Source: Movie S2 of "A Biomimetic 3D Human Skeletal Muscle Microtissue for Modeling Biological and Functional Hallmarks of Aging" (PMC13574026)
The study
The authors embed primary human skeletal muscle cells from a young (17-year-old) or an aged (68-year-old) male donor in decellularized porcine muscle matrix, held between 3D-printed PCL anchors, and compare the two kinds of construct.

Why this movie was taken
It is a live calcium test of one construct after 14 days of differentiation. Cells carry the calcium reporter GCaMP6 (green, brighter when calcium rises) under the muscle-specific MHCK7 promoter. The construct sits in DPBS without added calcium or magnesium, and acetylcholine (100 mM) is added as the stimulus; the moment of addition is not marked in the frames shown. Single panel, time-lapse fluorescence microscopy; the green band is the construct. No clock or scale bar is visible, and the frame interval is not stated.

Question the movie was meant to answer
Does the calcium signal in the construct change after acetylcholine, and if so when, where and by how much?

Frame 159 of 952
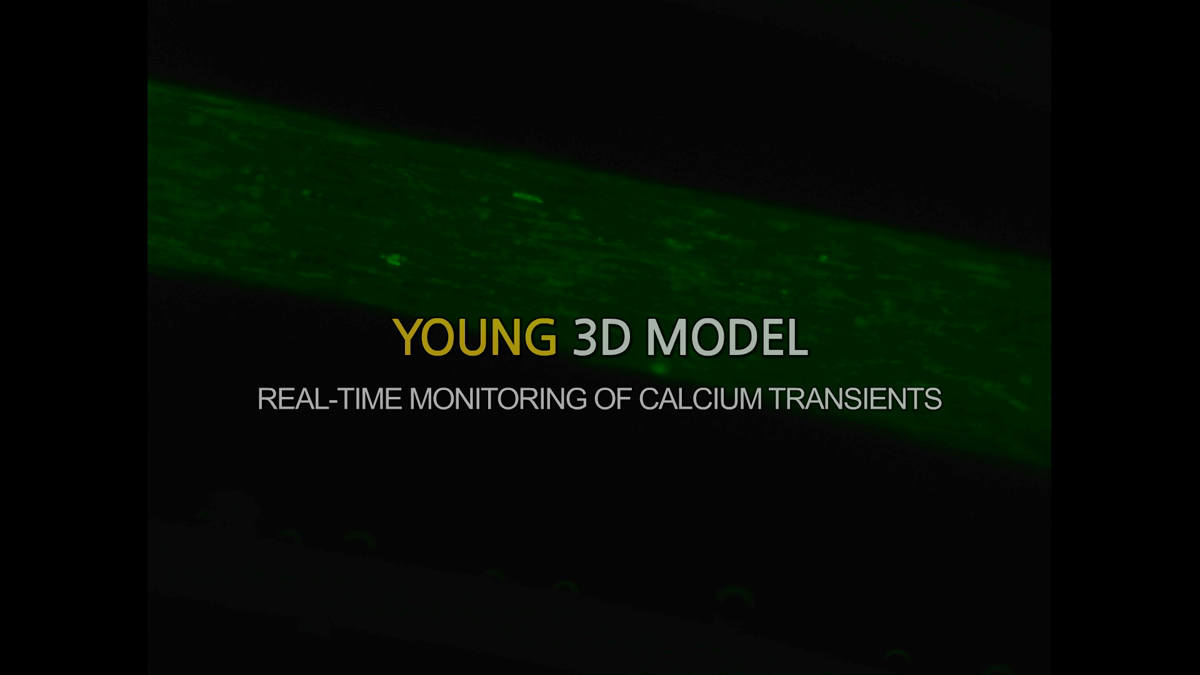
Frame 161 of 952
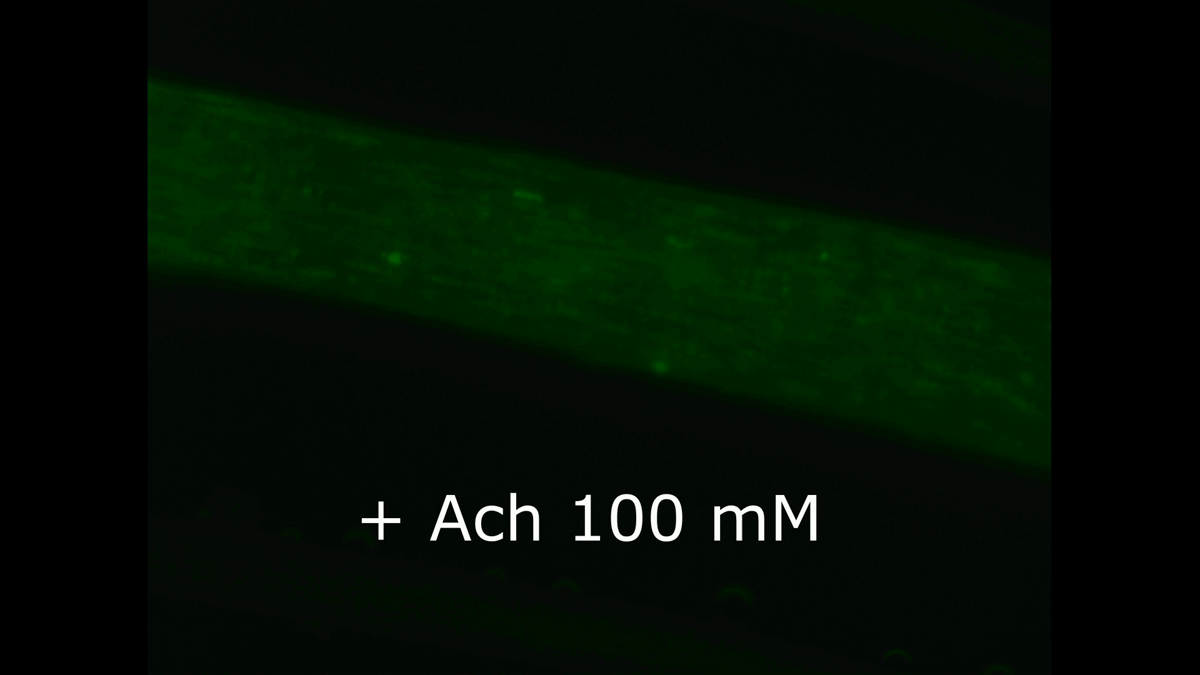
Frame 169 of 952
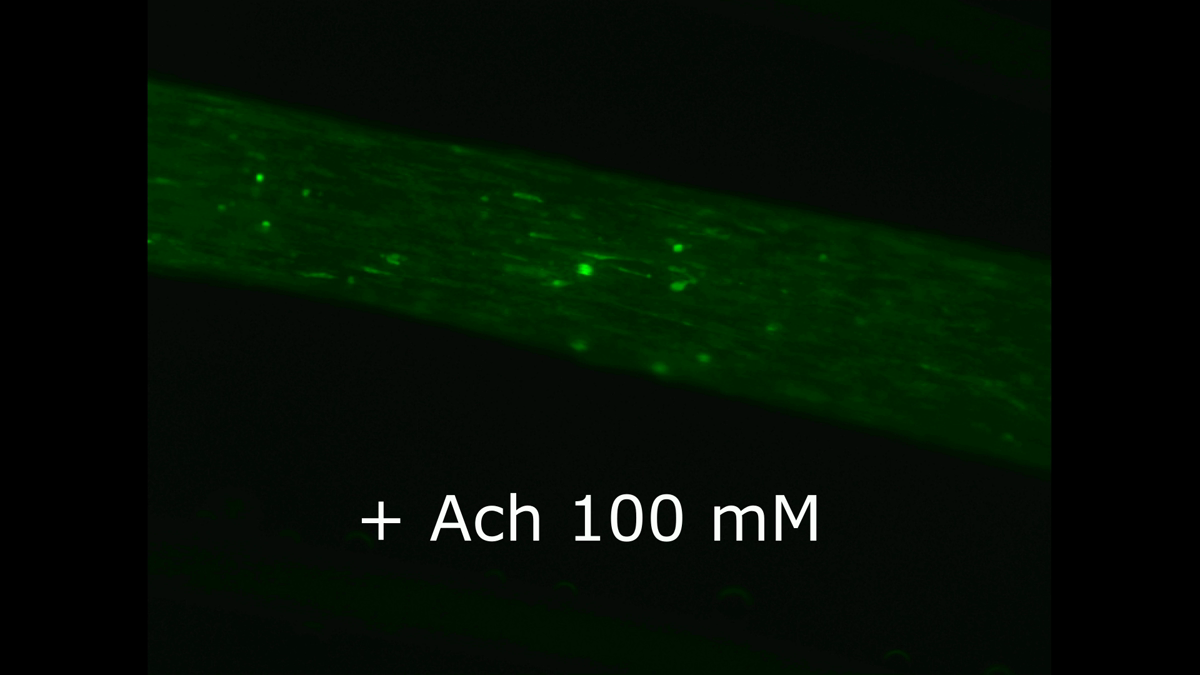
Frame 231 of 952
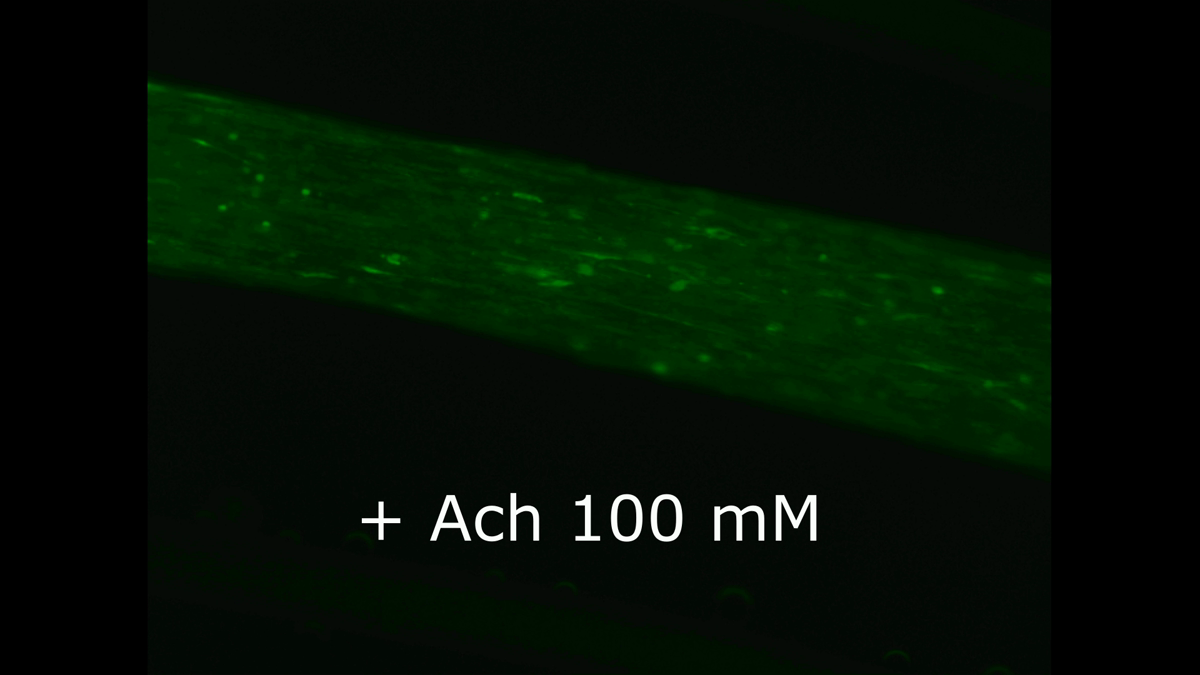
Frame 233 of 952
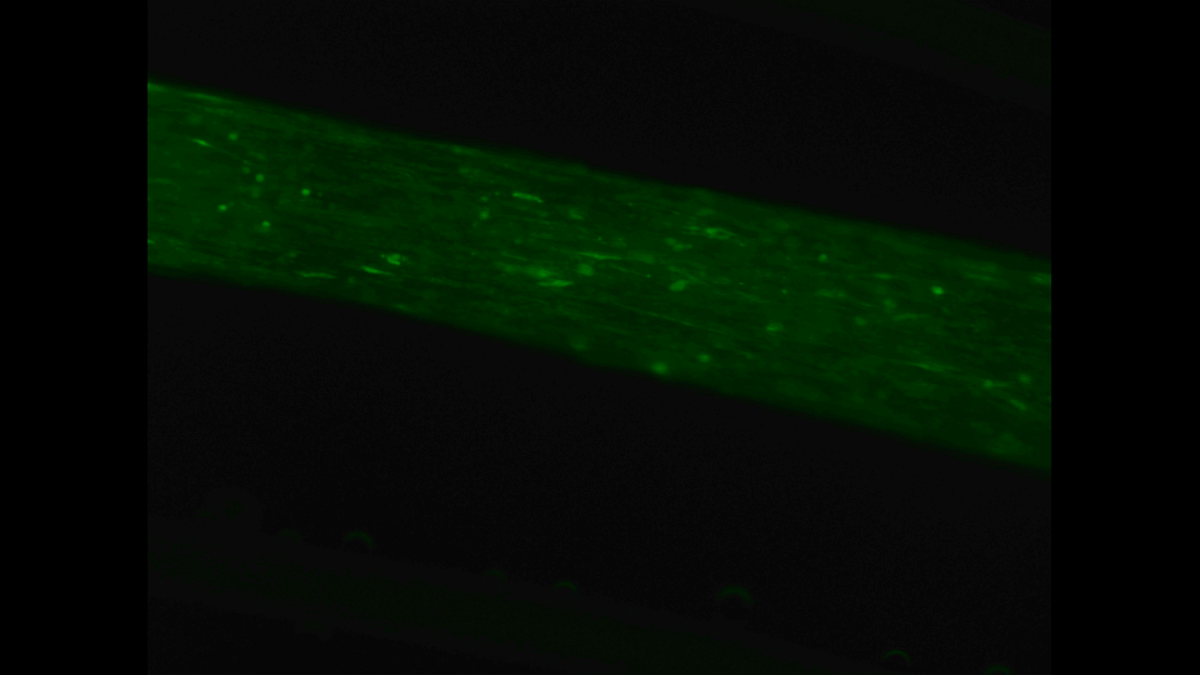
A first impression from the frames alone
Calcium response starts together over much of the strip but is delayed in the far end. Mid-strip and one end light up almost together near frame 167. The far end is mostly dark at frame 169, only partly active at 191, and has cells still rising at 218-245, with local tissue peaking around 263. A front advancing smoothly by diffusion from one end should give a graded delay, so near-simultaneity followed by a late zone suggests something else: drug landing above mid-strip, a local diffusion barrier, or a region with less mature receptors or excitation-contraction coupling. The far end itself is mixed, since some cells near its lower margin are bright by frame 191 while others wait, so delivery alone may not explain it.

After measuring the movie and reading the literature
Drug response sweeps obliquely across young muscle strip
After acetylcholine was added to one lab-grown strip of young human muscle, most of it lit up within a few images but its upper right corner lagged behind in a graded, slanting pattern, most likely because the drug reached that corner last, although drug arrival itself was not recorded.

The tests that would decide the cause are missing: no dye followed the drug, it was not added from the other side, and there is no field-stimulation or vehicle movie. What follows is a measured timing pattern in one young construct (title card) and an inferred cause.

Most of the strip brightens within a few acquired images after the acetylcholine caption, and the right end follows later. Twenty of 29 spots at the right end are late, against 12 of 91 elsewhere. Drift, saturation and the display edit do not explain this. The first reader's delay is therefore real.

Its two further claims do not hold as stated. The far end is not a random mixture: 19 of 22 upper spots are late, against 4 of 11 lower ones. And the delay is graded along the upper right, still increasing among the 15 spots at its far end (rho 0.59, p=0.02). In dim tissue with bright spots masked and no spatial smoothing, lower rows lead upper rows in 12 of 12 columns.

Several results limit this. Bright spots left of x=750 show no such slant, and the spots cannot tell a gradient from a late patch. Only two images precede the rise, so the apparent simultaneity elsewhere is partly a floor. Position explains about a third of the timing variance, and dimmer spots are later even after position is removed. Stray light may smooth the dim-tissue pattern.

Uneven drug arrival remains the likeliest cause. Acetylcholine was added to an immobilised strip in 4 ml of buffer. The order crosses the fibres, late spots rise more slowly, and in the far part delay is unrelated to response size. In the aged strip the left end is late instead, 11 of 14 spots against 6 of 29, but this weakens at a looser threshold, and across the strip its order is the same rather than reversed. A regional difference in the cells is not excluded.

The source text reports a region of interest peaking at 20 s in young and 120 s in aged tissue and, in the passages read, does not mention spatial timing. Figure 5 could not be viewed; the supplement has no calcium data. The nearest paper opened, PMC4337710, used the same reporter and an acetylcholine bolus, without an onset map in the passages read.

Within this strip, dim-tissue peak time ranges from about 9 to 46 images, so region choice and drug delivery deserve control. The age effect survives: 40 of 43 aged spots reached half-rise only after frame 500. This is probably an ordinary delivery gradient, useful as a caution.

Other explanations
1. Intrinsic regional difference in receptors or coupling, about 0.14. For: dimmer and weaker spots are later over the whole strip; spots fit a two-step patch almost as well as a gradient. Against: within x>=750 neither amplitude nor baseline predicts delay (n=36); dim tissue is ordered in 12 of 12 columns, including outside the patch. No receptor or maturity stain of this strip exists.
2. Local diffusion barrier, depth or frame shielding, about 0.11; a form of delivery that these data cannot separate. For: steep change near v=0.5 at x>850. Against: the cross-strip order extends to all columns. Depth was not imaged.
3. Cell-to-cell calcium or contraction wave, about 0.02. Against: no displacement front (<=0.5 px), order crosses the fibres.
4. Image artefact as cause of the delay, about 0.01. Compression blurs frames 161-163 and limits onset timing.

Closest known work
Nearest: PMC4337710 (opened at passages): human myobundles with MHCK7-GCaMP6 given an ACh bolus during imaging (10 mM in text, 100 mM in a legend), rise blocked by tubocurarine. Same: reporter, drug, bolus addition. Differs: passages read give amplitude and a representative trace, no onset map; its Video 5 was not seen. What is left as new: only a description of timing across one construct.
PMC11222430 (opened at passages): 2D iPSC myotubes, ACh added to the well after a medium-only addition, the control missing here; no position analysis in the passages read.
PMC13574026 (source paper, opened): delay between donors, not within a construct.
PMC9282836 (not opened): young and old donor myobundles in a perfused chip; abstract start only.
Searches for position-dependent delay after bath application gave nothing on muscle. Uneven arrival of hand-added drugs is established general knowledge.

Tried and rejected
Point source: leave-one-out R2 0.295, poorly localised, so no origin is claimed. Graded against stepwise in spots: not separated (interval -0.08 to 0.14). Slant in bright spots at x<750: not found. Full reversal in the aged strip: narrowed to the long axis, because the cross-strip tendency is the same. The smoothed timing map would look smooth by construction, so the unsmoothed masked test of a check replaces it. Drift or contraction: <=0.5 px; the lower registration window locked onto the caption and was discarded. Seconds per image from 20 s and 120 s peaks: not possible without the region of interest. Whole-strip aged mean: dominated by fading.

